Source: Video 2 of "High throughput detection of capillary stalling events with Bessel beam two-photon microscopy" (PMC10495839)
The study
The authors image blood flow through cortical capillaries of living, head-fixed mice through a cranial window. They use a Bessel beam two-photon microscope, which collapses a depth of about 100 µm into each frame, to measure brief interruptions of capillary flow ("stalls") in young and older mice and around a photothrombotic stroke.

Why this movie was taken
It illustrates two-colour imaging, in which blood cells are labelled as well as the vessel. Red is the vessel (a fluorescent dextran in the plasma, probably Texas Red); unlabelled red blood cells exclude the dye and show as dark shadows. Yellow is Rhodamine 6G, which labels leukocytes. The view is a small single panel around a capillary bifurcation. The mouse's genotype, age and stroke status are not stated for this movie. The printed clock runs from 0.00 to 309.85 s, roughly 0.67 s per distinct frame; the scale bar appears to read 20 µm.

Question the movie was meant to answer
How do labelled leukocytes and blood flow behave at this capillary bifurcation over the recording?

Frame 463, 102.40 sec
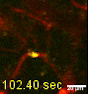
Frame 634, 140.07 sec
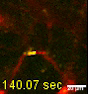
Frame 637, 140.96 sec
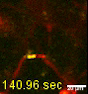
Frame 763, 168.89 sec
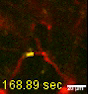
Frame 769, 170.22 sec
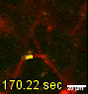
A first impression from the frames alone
The leukocyte brakes when its front reaches the perivascular spot and speeds up when its rear clears it. Seen: the fast slide into the arch (83.78-85.11 s) ends with the cell's front next to the labelled spot (frame 400). The cell then creeps at about 5 µm/min while lying beside the spot. Its next clear jump (194.6-196.8 s) begins when its trailing end is about level with the spot (frame 879), and it later reaches about 15 µm/min. Inference: the spot may mark a pericyte soma, a slight narrowing or an adhesive patch of endothelium that sets where the leukocyte is held. Dye-poor gaps also stand next to this spot at 0-7 s and during much of the later stall. Known: leukocytes can lodge at narrow or pericyte-covered capillary sites. The notes treat the spot only as a non-obstructing landmark.

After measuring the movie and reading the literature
White blood cell brakes at a capillary bend
One white blood cell plugging a mouse brain capillary stopped sliding when its front reached a small labelled spot at the start of a bend, and moved almost three times faster once its back end reached the same place; this was seen once, and the cause was not tested.

Leukocytes are wider and stiffer than red cells and can plug brain capillaries. Here one Rhodamine 6G-labelled leukocyte sits at a junction for about 12 s, slides into an arch, then creeps for more than two minutes. The first reader proposed that a labelled spot beside the vessel sets where it is held.

First, what could not be tested: the spot's identity, adhesion, pressure, and whether a second leukocyte behaves the same. No other cell was detected passing the spot, and the paper's other movie has one colour. Everything below is one cell and one passage.

The timing is real. After registration, the fast slide ended at 85.1 s with the front within about 2 µm of the spot, where it stayed until a hop at 109 s that the first reader did not list. The main release came at 195.5-195.8 s, with the rear 0.6-0.8 µm short of the spot, and rear speed rose from about 6 to 15 µm/min. Frame motion does not explain it.

The alignment is not exclusive: 2 of 5 main speed changes fit the claim, the hop partly fits, and two occurred elsewhere. A randomly placed landmark would match both events within 1-2 µm in 1-10% of positions, before allowing for choosing it afterwards.

The cause is open. No pinch appears at the spot: no plasma dip, no loss of half-width, no waist in the cell. Pixels are about 1 µm, so a slight narrowing remains possible. The vessel does start to bend here, curving most about 4 µm further on. Before the stall, plasma signal drops by about 30% over those 4 µm, but after 301 s the decline is smooth, so a narrower lumen is not established. A simulated neutrophil entering a constriction shows the same two speed peaks separated by slow squeezing. Yet squeezing should lengthen the cell during creep, and its length stayed flat until release. Later thinning is mixed with loss of total signal. Side branches were steady at release but reorganising over 85-115 s.

I favour passage through the bend, at about 45%, ahead of a perivascular constriction, adhesion or crawling, and chance. A pericyte link is plausible because blocks cluster near pericyte somata in Alzheimer's-model mice.

The source paper, with all five figures and the supplement text examined, does not report or plot this. It is a well-timed single example of a known kind of event. Repeated passages with a pericyte reporter would decide.

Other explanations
1) Perivascular cell, such as a pericyte soma, narrowing or stiffening the wall at the spot, about 20%. For: alignment; blocks are known to lie near pericyte somata. Against: no plasma dip, no half-width fall and no fixed waist in the leukocyte at 0. A sub-micron narrowing cannot be excluded. 
2) Adhesive patch or active crawling, about 20%. For: slow creep at constant length suits it at least as well as squeezing does. Against: nothing positive; adhesion is unmeasured. 
3) Chance or an unseen flow change, about 15%. For: 2 of 5 speed changes are elsewhere; landmark chosen afterwards; side branches reorganise over about 85-115 s, covering the brake and the hop. Against: no branch change at 195 s; random-landmark figure 1-10%. 
4) Motion, threshold or bleaching artefact: rejected for the timing, not for the thinning.

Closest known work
Nearest: PMC11537984 (opened). In Alzheimer's-model mice, 119 capillary blocks lay closer to pericyte somata than chance; stalled neutrophils were larger than the lumen. Same: a leukocyte held beside a possible mural site. Differs: labelled pericytes and many sites; the passages read do not follow one cell's front and rear. 
PMC3603890 (opened): simulated neutrophil in a constriction, velocity peaks just before wall contact and at passage of the throat, most time spent being squeezed. Same sequence; sub-second, frictionless, lung model. 
PMC4192594 (opened): integrin-dependent neutrophil crawling in capillaries, skin infection. 
PMC13334891 (opened): review of stalling; passages read do not describe this. 
PMC8962364 (not opened, abstract start only). 
Left as new: only a single in vivo record in which the front-stop and rear-release of one cortical leukocyte share one landmark.

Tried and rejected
Pinch at the spot: none. A first profile gave a false dip at 0 because the background included the spot; measuring the far side removed it. 
Fixed waist in the cell: none. 
Elongation during creep: absent, against squeezing. 
Other leukocytes passing the spot: 0 detected above 5 SD along the arch, so the refuting case (a cell passing unslowed) could not be tested; the same signal easily detects the main cell, but a fast cell between frames would be missed. A faint green signal at 300.5-301.2 s reached only about -10 µm. 
Red-cell pinning: a stationary gap straddles the spot at 0-8 s, but another stands at about +11 to +21 µm, so the whole column was stopped; after 224 s gap edges drift through the spot, including backwards. 
Branch-flow trigger at 195 s: none seen.

